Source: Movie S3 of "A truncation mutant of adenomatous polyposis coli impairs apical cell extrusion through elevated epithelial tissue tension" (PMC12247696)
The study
The authors alter the APC (adenomatous polyposis coli) gene in MCF10A cells, a human breast epithelial line, and test how this affects mechanical tension in the monolayer and the fate of dying cells.

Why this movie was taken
Single cells in confluent monolayers are injured by aiming a two-photon pulsed laser (790 nm) at the nucleus, to induce apoptosis, and are then followed. Five panels, labelled in the frames: (a) WT; (b) APCKO, complete APC knockout; (c) APCTrunc, expressing an N-terminal APC truncation; (d) APCKO+N-APC, knockout cells given a GFP-tagged N-terminal APC fragment; (e) APCTrunc treated with ATM1001, a tropomyosin inhibitor (2.5 µm­ol/L, 24 h before and throughout imaging). The sixth position is empty. Red: E-cadherin-mCherry, outlining cells. White: Annexin V, cell death marker. Green (panel d only): N-APC-GFP. Live confocal imaging, one frame every 30 s for about 1 h; clock printed as hr:min:sec. Scale bars 10 µm. Whether the first frame is just before or just after injury is not stated.

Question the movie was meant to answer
What happens to the injured cell and its neighbours within the hour, and does this differ between the APC conditions and with the inhibitor?

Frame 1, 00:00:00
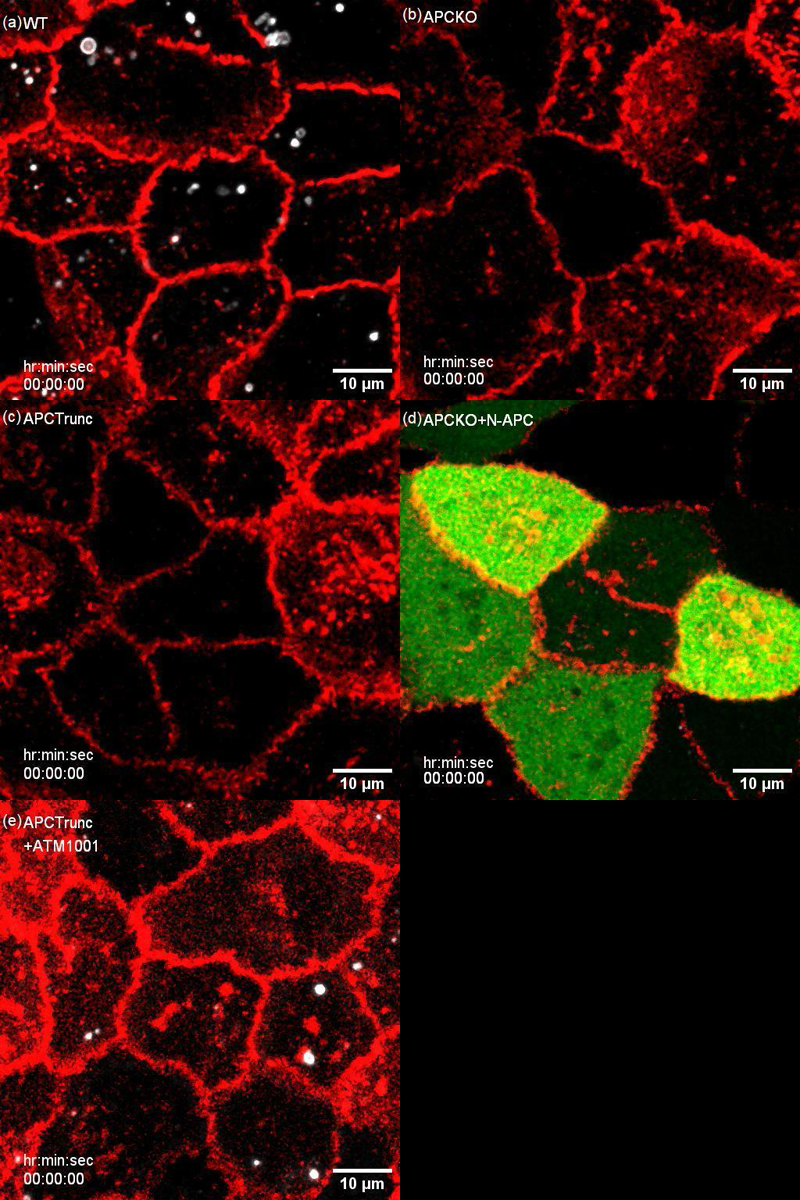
These MCF10A monolayers are sheets of epithelial cells held together by E-cadherin, which binds cell to cell and couples through catenins to contractile actomyosin, so each junction both seals the sheet and carries tension. In other epithelia, a dying cell contracts while its neighbours detect it, assemble actomyosin around it and push it out as they close beneath it, which preserves the barrier. That response needs tension to be passed across junctions. APC binds microtubules and actin regulators as well as β-catenin, so its loss or truncation could change that mechanics; ATM1001 tests whether tropomyosin-bound actin filaments contribute.

At this point the sheets are still intact. E-cadherin forms unbroken borders around cells in every condition, and no cell has visibly shrunk or been squeezed out. Annexin V, which binds phosphatidylserine once it is exposed on dying cells, outlines no whole cell. It marks only scattered particles in WT and in APCTrunc+ATM1001, probably debris from earlier deaths. The rescued knockout is a mosaic: two cells hold abundant N-APC-GFP, others much less, so neighbours may not respond alike. No injury is evident yet, which fits either a pre-injury frame or one taken too soon after it for a response.

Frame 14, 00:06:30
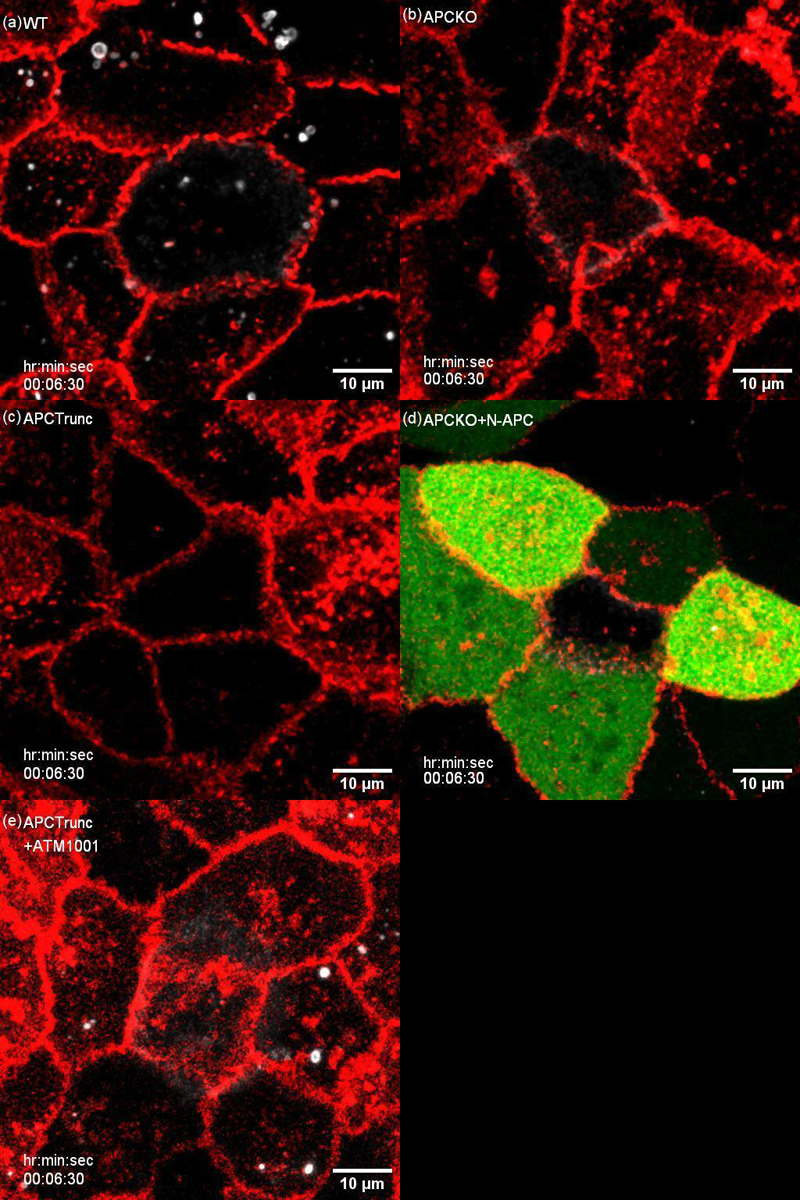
Injured cells are now identifiable in four conditions. Annexin V shows that they expose phosphatidylserine or have leaky membranes that admit the probe, and it builds gradually from about 3 to 4 min. That is faster than typical caspase-driven exposure, so laser damage and calcium-activated scrambling probably contribute.

The central WT cell swells or spreads, its E-cadherin outline growing from about 440 to 730 µm² while Annexin V rises at its edge; water entry or weakened cortical tension could explain this. The APCKO cell keeps most of its outline as its perimeter becomes labelled, but from 4 to 5 min a neighbour-neighbour border lengthens into it from one corner, the first sign of closure here. In the rescue, a weakly expressing cell loses its GFP within the first minute, by leakage or bleaching. Annexin V then appears where its border with a moderately expressing neighbour broadens and that neighbour's GFP starts to enter. With ATM1001, faint Annexin V outlines a footprint wider than the target's E-cadherin border, so its membrane probably already lies over or under neighbours.

E-cadherin still encloses these cells, so the sheet has not visibly opened. APCTrunc shows neither Annexin V labelling nor a clear shape change, so its target remains unidentified.

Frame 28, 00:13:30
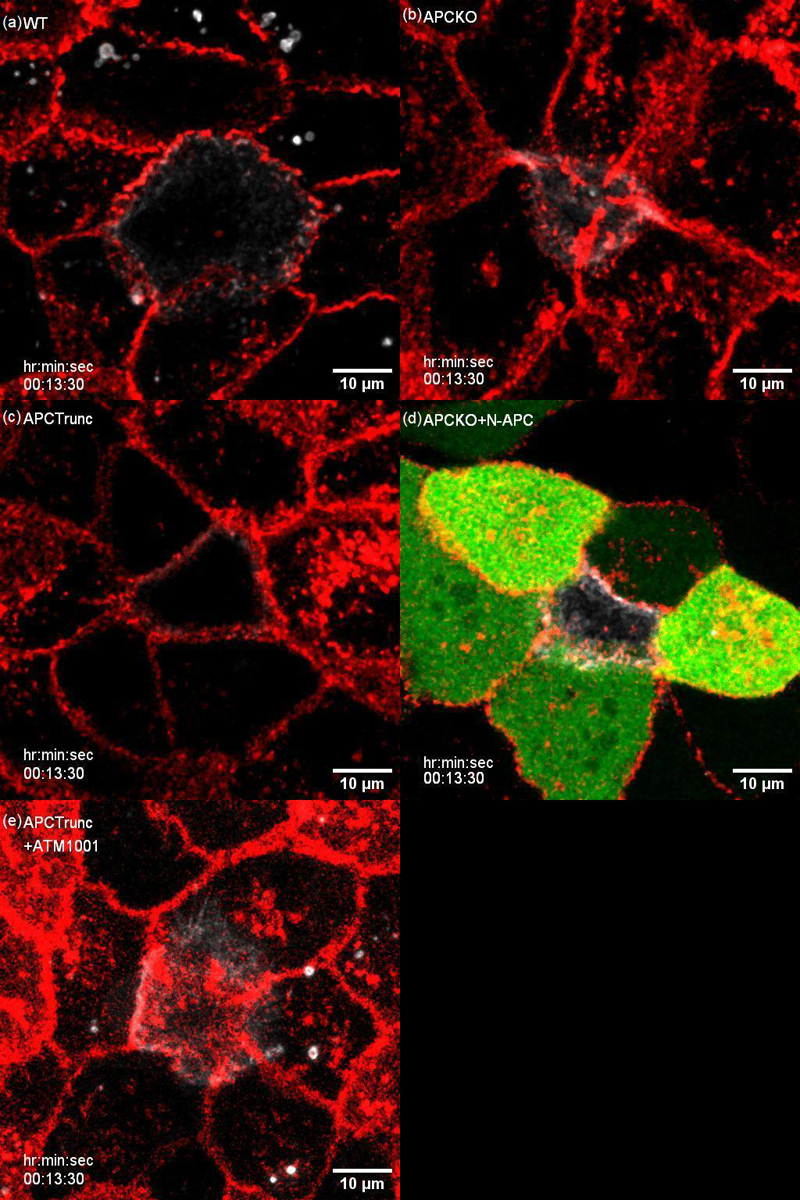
Neighbours have begun to close over or under the dying cell in three conditions, furthest along in APCKO. There a second E-cadherin border reached in at about 7 min, and the new borders now nearly meet across the Annexin V-positive cell, whose footprint has itself shrunk by about 30% since 06:30. The neighbours are probably making contacts with each other while corpse membrane persists at this level; in MDCK sheets, lamellipodia can seal the basal side before the apical side closes (PMC7810754). A single plane cannot show which side is closing here.

With ATM1001, the target's junctional outline narrows and blurs as one neighbour pushes in as a wedge. Streaky Annexin V-positive membrane lies beyond these borders without spreading further, so neighbours are moving across it. In the rescue, a moderately and a strongly N-APC-expressing neighbour each advance about 4 µm, halving the corpse's GFP-free area since the first minutes.

The WT cell remains broad, but the E-cadherin border on one side bows inward with Annexin V extending past it, so dying cell and neighbour probably overlap. APCTrunc's target is now clear: the central triangular cell gains faint Annexin V, later than the others. Its E-cadherin outline has narrowed by about a quarter, a change that began before the label was clear.

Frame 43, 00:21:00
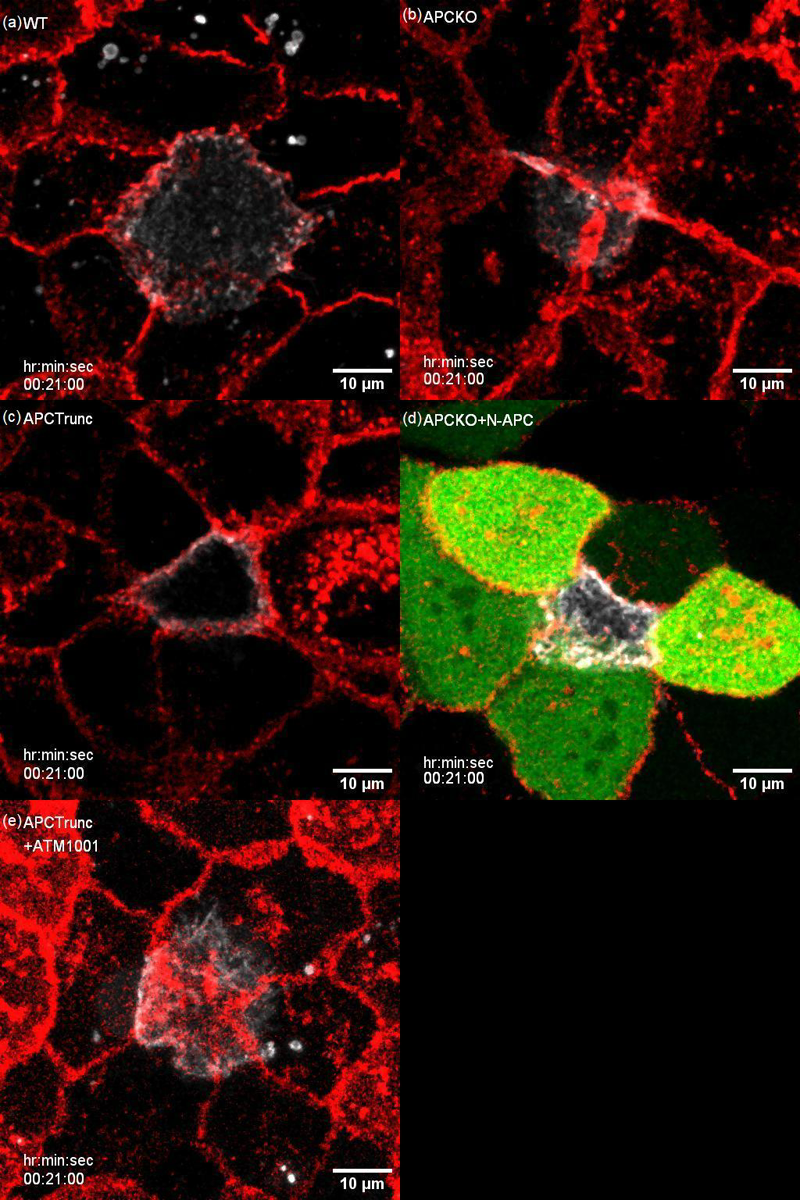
The APCKO neighbours have nearly completed their seal. Their E-cadherin borders joined at about 15 to 18 min and now thicken on a compact junction, where a small ring probably marks the last of the dying cell's apical outline. Annexin V persists on both sides of the new borders in a smaller footprint, so dead membrane still overlaps the neighbours, above or below.

The APCTrunc target closes differently. It gains a continuous Annexin V rim around a dark interior, and its E-cadherin outline contracts from about 340 to 260 µm² while staying closed, so its neighbours remain attached as it narrows. A contractile ring in the cell or its neighbours would produce this, though no actin or myosin reporter shows one.

With ATM1001, the E-cadherin borders of several neighbours run further into the Annexin V-positive footprint and converge inside it, while the footprint slowly shrinks; a faint rounded lobe also appears beyond its edge. In the rescue, Annexin V brightens strongly as the moderately expressing neighbours keep sliding over or under the corpse. WT lags: Annexin V fills its footprint more evenly and its E-cadherin rim breaks into puncta on a scalloped outline, suggesting junctions are being lost or pulled out of plane with little constriction.

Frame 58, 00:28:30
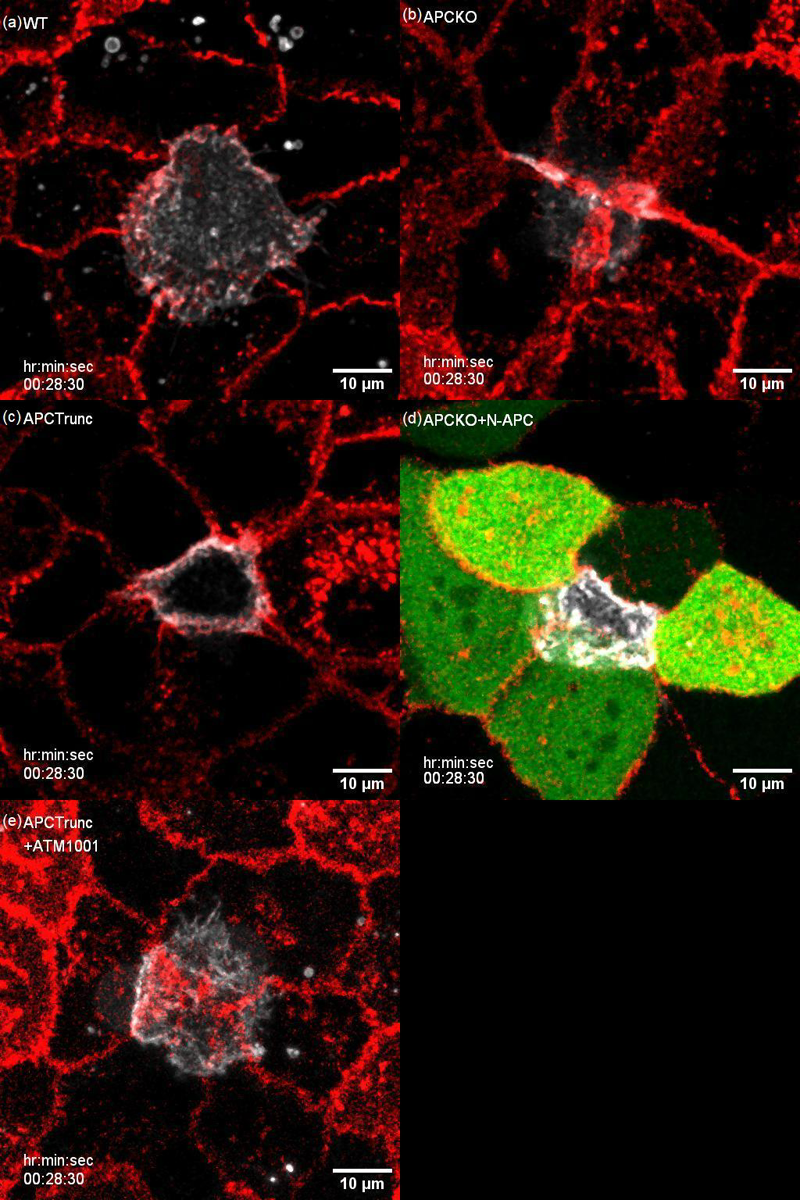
The dying cells keep shrinking outside the knockout, most clearly in APCTrunc. There the E-cadherin outline is now less than half its early area, and the dark interior becomes rounder as the Annexin V rim thickens, leaving one corner drawn into a tapered point. This fits constriction by the cell or its neighbours, although a sloping edge could contribute. The WT cell has been losing footprint slowly since about 12 min, and fine Annexin V-positive threads remain beyond its edge, probably retraction fibres still attached to neighbours or substrate; its E-cadherin rim breaks up further.

In APCKO, the neighbour borders hold. Annexin V rises to about 24:30 and then dips a little, staying above its 21:00 level, while faint label appears beyond the seal among neighbours on one side. The corpse is therefore still there, and part of it extends past the new junction.

With ATM1001, neighbour borders now meet well inside the streaky footprint, which has stopped shrinking. Pale rounded lobes become clearer beyond its edge, probably blebs over neighbours. The rescued cell gains still more Annexin V, but its covering neighbours slow markedly, so closure there began early and now nearly stalls.

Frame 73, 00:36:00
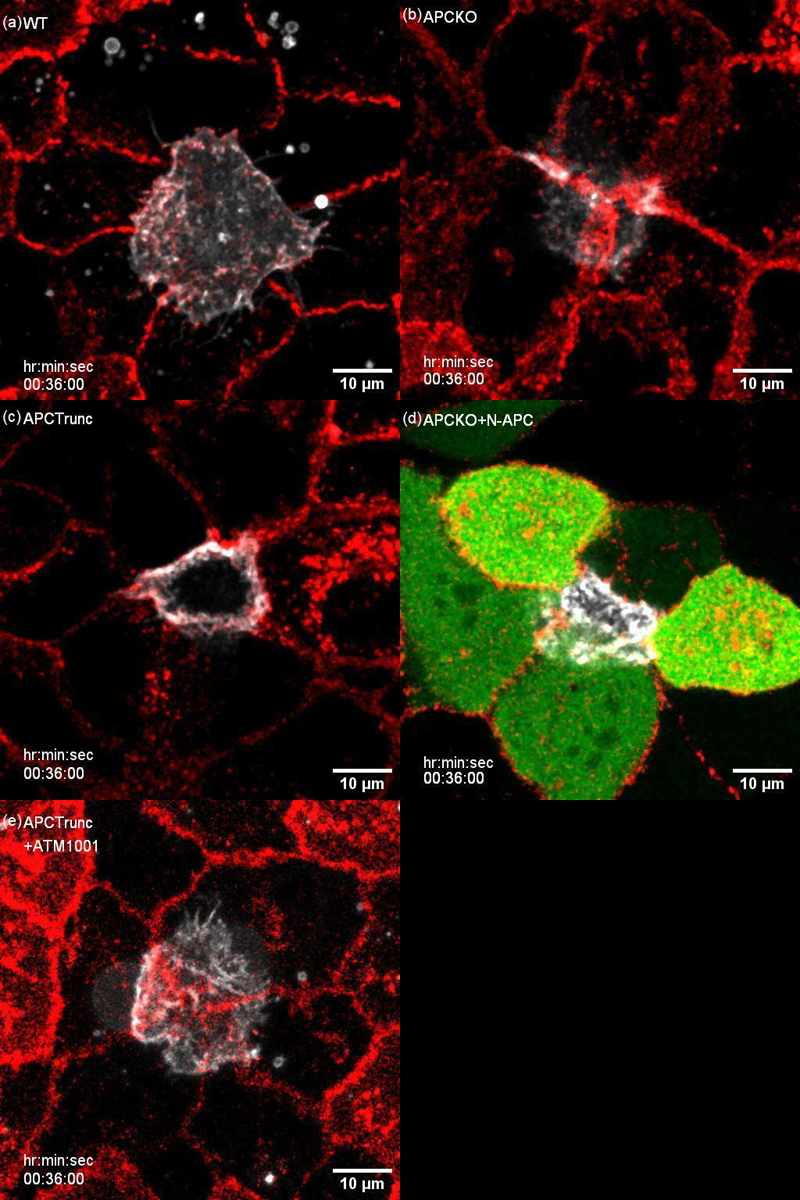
With ATM1001, an E-cadherin border from one side extends to the middle of the labelled footprint, where other neighbour borders already converge, so neighbours are probably meeting across the dying cell; folds in its own membrane could add some of the signal. One side of the footprint still carries a broad patch of scattered E-cadherin rather than a single border. Meanwhile, two smooth lobes beyond its edge become clearer, the larger one brightening steadily, suggesting that pressure inflates blebs where membrane has detached from the cortex.

In the rescue, the moderately expressing neighbours resume their advance. Their GFP-containing cytoplasm increasingly overlaps one side of the Annexin V-positive area, whose signal weakens, suggesting that they slide over or under the corpse. One of the two strongly N-APC-expressing neighbours does the opposite: from about 32 min it starts to lose cross-sectional area.

The WT cell retracts slightly, leaving longer threads; its E-cadherin rim has become puncta scattered across the footprint, consistent with junction disassembly or internalisation. The APCKO ring narrows, and Annexin V remains beneath the seal. APCTrunc thickens its Annexin V rim, but its contraction slows, and a faint Annexin V-positive patch lies outside the rim under or over one neighbour.

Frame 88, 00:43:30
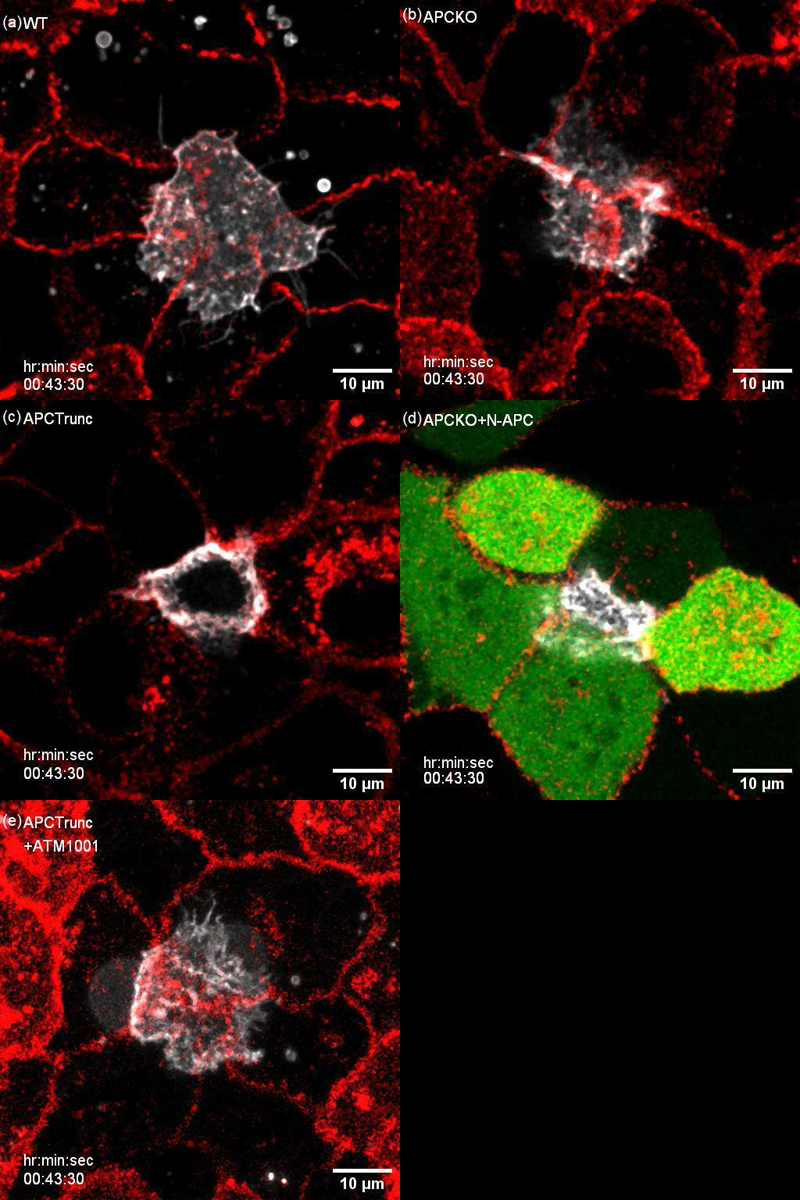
The WT neighbours now begin to meet across the dying cell. From about 38 min, E-cadherin borders lengthen into its Annexin V-positive footprint from several sides, while its margin retracts a little and leaves thin threads attached outside. As in APCKO, this suggests neighbours are remaking junctions above or below a persisting corpse, but much later.

In APCKO, Annexin V sharpens into a ruffled sheet around the convergence point from about 40 min, covers the small ring and extends further beyond the seal. More distant borders change too, so the corpse or the whole sheet has probably shifted relative to the focal plane.

In the rescue, the shrinking, strongly N-APC-expressing neighbour loses more than a third of its cross-sectional area in this interval, mostly after 40 min, and draws back from the corpse by contraction or movement out of plane. The moderately expressing neighbours still creep forward on the other side. With ATM1001, the neighbour borders keep their convergence inside the footprint; they look patchier, but E-cadherin dims across the whole field, so this is weak evidence that contacts are failing. The blebs persist. APCTrunc contracts only slightly further, its rim thickened but unclosed.

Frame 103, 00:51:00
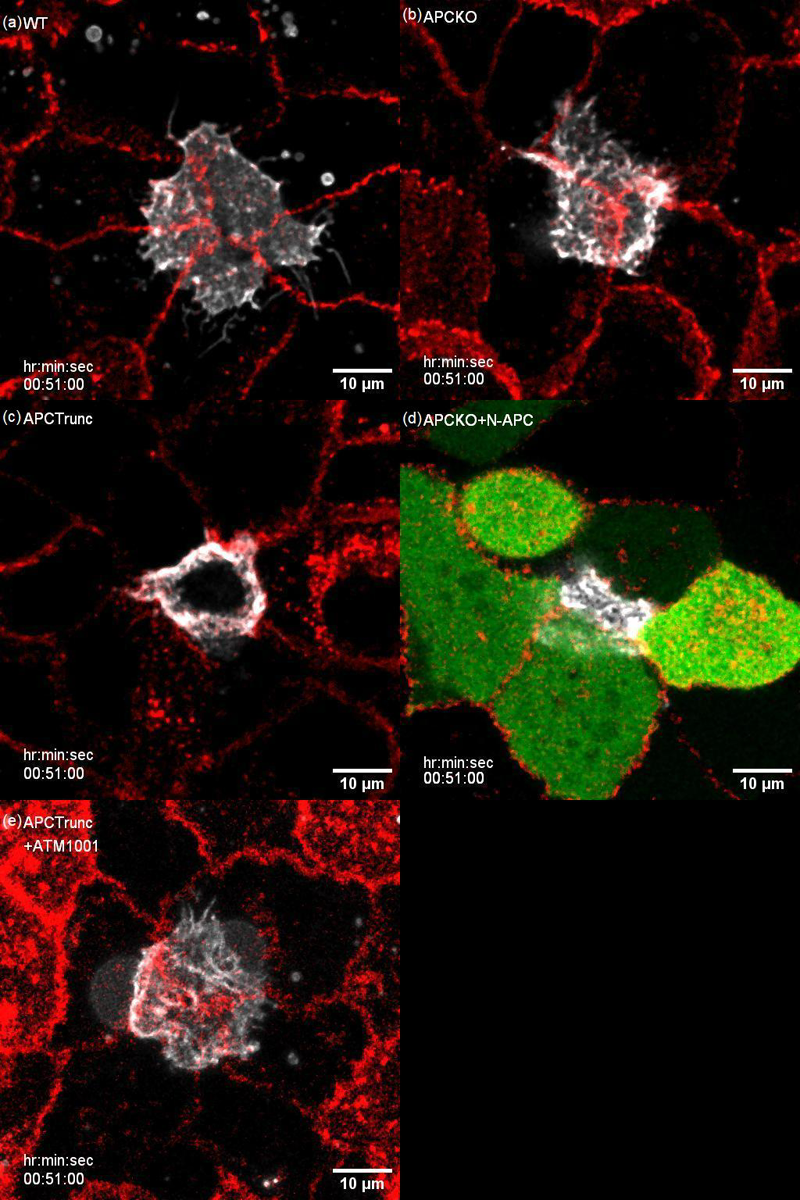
The WT neighbours now come close to sealing over or under the dying cell. Their E-cadherin borders extend in from several sides and converge near its centre, leaving a small gap that resembles the earlier APCKO ring. The Annexin V-positive footprint between these borders, with its lobed edge and outer threads, is about a quarter below its peak but still larger than the cell's original outline. Closure therefore proceeds by neighbours making new contacts across the corpse, without the corpse first constricting to a point or leaving.

In APCKO, the seal holds while Annexin V brightens into a ruffled, more extensive sheet. More corpse membrane has probably entered the focal plane or become labelled.

In the rescue, one strongly N-APC-expressing neighbour keeps shrinking and rounding, pulling away from the corpse, while Annexin V on the opposite side dims under GFP-containing cytoplasm. Moderately expressing neighbours probably cover that side.

APCTrunc narrows only slightly now, so its earlier contraction has nearly stopped with the ring still open. With ATM1001, blebs and folded membrane persist; the neighbours' borders still meet inside the footprint, but scattered E-cadherin on one side leaves it unclear whether they form a continuous seal.

